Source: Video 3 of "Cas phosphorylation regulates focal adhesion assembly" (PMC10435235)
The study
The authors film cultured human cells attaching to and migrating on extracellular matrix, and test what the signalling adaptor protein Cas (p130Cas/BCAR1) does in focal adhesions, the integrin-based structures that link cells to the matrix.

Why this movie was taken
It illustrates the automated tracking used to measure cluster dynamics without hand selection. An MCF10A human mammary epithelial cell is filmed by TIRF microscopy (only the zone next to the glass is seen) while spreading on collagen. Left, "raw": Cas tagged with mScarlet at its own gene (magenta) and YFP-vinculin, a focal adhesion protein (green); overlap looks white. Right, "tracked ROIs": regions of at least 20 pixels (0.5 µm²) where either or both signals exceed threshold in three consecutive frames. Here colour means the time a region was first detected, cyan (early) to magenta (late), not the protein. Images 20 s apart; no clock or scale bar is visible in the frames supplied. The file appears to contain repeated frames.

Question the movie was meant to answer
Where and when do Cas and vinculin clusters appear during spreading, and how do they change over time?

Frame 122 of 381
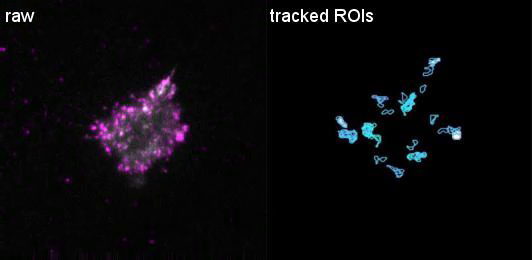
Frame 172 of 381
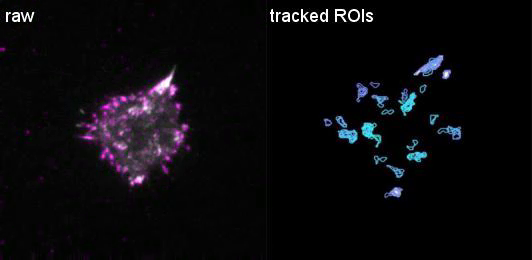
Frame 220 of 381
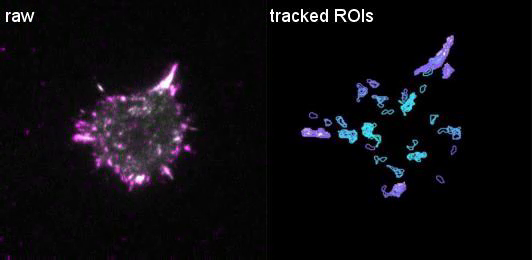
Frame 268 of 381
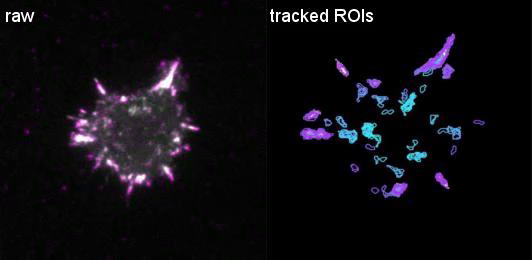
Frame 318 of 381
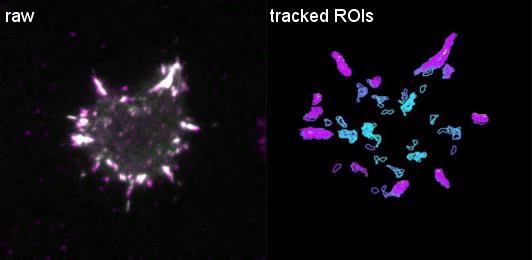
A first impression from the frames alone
Many of the lasting anchors begin as thin spikes, while many rim puncta fade. Seen: several of the largest late radial contacts occupy sites that first held a thin, pale or weakly tinted spike: the upper tip (119-172), the opposite tip (122-184), the isolated upper-flank contact (194-259) and the far flank (172-248). Many Cas-rich puncta formed along the broad rim at 74-194 dim or are left behind. The lower-edge cluster is a clear exception, because it matures without an obvious spike stage. Inference: bundled actin in a filopodium-like spike may give an adhesion a ready-made track for pulling, favouring growth and survival. The alternative is simple geometry: contacts at outward corners carry more tension however they began.

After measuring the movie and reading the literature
Some lasting cell anchors start as thin spikes
In this one spreading cell, four large lasting anchors stand where a thin spike reached out first, and clusters born beyond the edge outlast rim clusters, but the advantage did not repeat in three other cells and its cause was not tested.

A cell settling on collagen keeps only some of its early contacts. The first reader saw that several lasting contacts stand where a pale spike reached out earlier, while many Cas-rich rim dots fade.

What does not hold comes first. The survival advantage was found in one of four scored cells; none of the other three repeats it. In this cell it weakens when each final contact is counted once (9/15 against 5/20, p=0.08) and when distance from the centre and birth time are matched (p=0.11). Five of fourteen large final contacts had no birth beyond the edge. No actin or membrane marker was filmed, so the spikes cannot be proved to be filopodia.

What is seen: after removal of repeated frames (89 images, negligible drift), four of the five listed spikes precede a large contact, at the upper tip, left tip, upper flank and right flank; the lower spike gives a smaller one. The lower-edge cluster lacks a thin spike. Of new clusters first seen beyond the edge, 16 of 21 last to the end, against 9 of 23 at the rim (p=0.017). Birth beyond the edge is a proxy for a spike, and faint objects are easier to see there. The same sequence is clear in the lower DMSO cell of Video 9, yet its outside births fared no better (14/20 against 22/26).

The known explanation is that filopodia adhesions mature when the advancing edge stops beside them (PMC4167701). I tested this. Lasting sites had the edge nearby for longer (340 against 140 s, p=0.007), but that time did not predict size within either class and did not account for the outside effect. Pausing is therefore plausible, not shown. Geometry also gets mixed results: radius halves the effect, final depth does not.

The pale start is real in this cell (green/red 0.65 against 0.40), with one of seven spike sites an exception at 0.41, but the cell interior has a similar ratio. Pale outside births lasted in 11 of 11 cases against 5 of 10 red ones, with a cut-off chosen afterwards. Cytosolic YFP-vinculin in a thin process could explain the tint.

The source paper does not mention spikes or filopodia. Figure 1F shows this cell with them; Figure 1 supplements 2 and 3 and Figure 7 do not analyse them. Filopodia adhesions giving rise to focal adhesions is published.

My conclusion: spike-first contacts are a new example of a known route. Whether spike origin itself favours survival is unsettled, and needs many cells with an actin marker, matched for edge position and time.

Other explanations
1. Geometry alone: outward position decides fate. For: adjusting for radius and time halves the effect and leaves it non-significant (0.24, p=0.11); radius correlates with end size (rho 0.35, p=0.02; 0.72 in Video 9 upper DMSO; but -0.35, p=0.053 on fibronectin and 0.04 in Video 9 lower DMSO). Against: adjusting for final depth and time leaves 0.40 (p=0.01), and depth itself then predicts nothing (-0.04). About 40% as sufficient alone; overlaps the main account.
2. A spike bundle as a special track that favours growth. For: pale outside births 11/11 vs red 5/10 (post hoc). Against: no actin marker; 0 of 3 other cells repeat the advantage; tint does not predict size among outside births (rho 0.01 here, 0.05 in Video 9 lower DMSO; on fibronectin 0.83, p=0.04, 6 births). About 20%.
3. The tint is cytosolic YFP-vinculin in a thin process. For: ratio close to the cell centre. Against: none decisive; some white dots are clearly adhesion-like at once. About 65% for the tint alone.
4. Display, drift or repeated frames. Against: checks. About 3%. Detection bias (faint births are easier to see on black than in the crowded rim) remains and may affect the counts.
5. Retraction fibres. Against: spikes lie ahead of a growing cell. About 5%; possible late on the concave upper flank.

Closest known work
Nearest: PMC4167701 (opened). Fibroblasts spreading on fibronectin; filopodia shaft integrin adhesions carry vinculin, grow and persist when the lamellipodium pauses (contact 542 s, n=18) and disassemble when overrun (69 s, n=6). Same: spike adhesion becomes a lasting contact during spreading. Differs: integrin beta3 and fibroblasts, not Cas/vinculin in MCF10A on collagen; no comparison with rim puncta in the passages read.
PMC6345628 (opened): filopodia adhesions nucleate nascent adhesions, and shaft paxillin clusters give rise to focal adhesions; Cas and vinculin are both found in filopodia. Differs: myosin-X filopodia in U2OS.
PMC5651867 (abstract only): the other order, adhesions at the edge before myosin-X filopodia. PMC2910478 (abstract only): filopodia link protrusion and contraction.
Left as new: only the paired Cas/vinculin view of such sites in one MCF10A cell, and an unrepeated side-by-side count against rim births. An older paper on filopodia in cell spreading recalled from memory was not available to read.

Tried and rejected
First body mask included halo and was replaced. Overlap tracking broke up in the crowded rim (899 tracks, 212 lasting 3 images), so site-based birth and fate was used; it misses births touching existing signal and births after about f287. Some outside births are immobile red dots; dropping them strengthens the result. Pausing of the edge as mediator: not supported within classes. Video 1 scoring hit a neighbour and the frame edge; Video 7 gave 1-2 births per cell; Video 9 lower cell is partly masked. EHT1864 and DPI cells (Video 9) show no long spikes or large contacts by eye, but they hardly spread, so they do not separate the explanations. Point half-times are unreliable where contacts slide. A check failed on syntax and was rerun as a check. Many tests were run on one cell and p values are uncorrected.

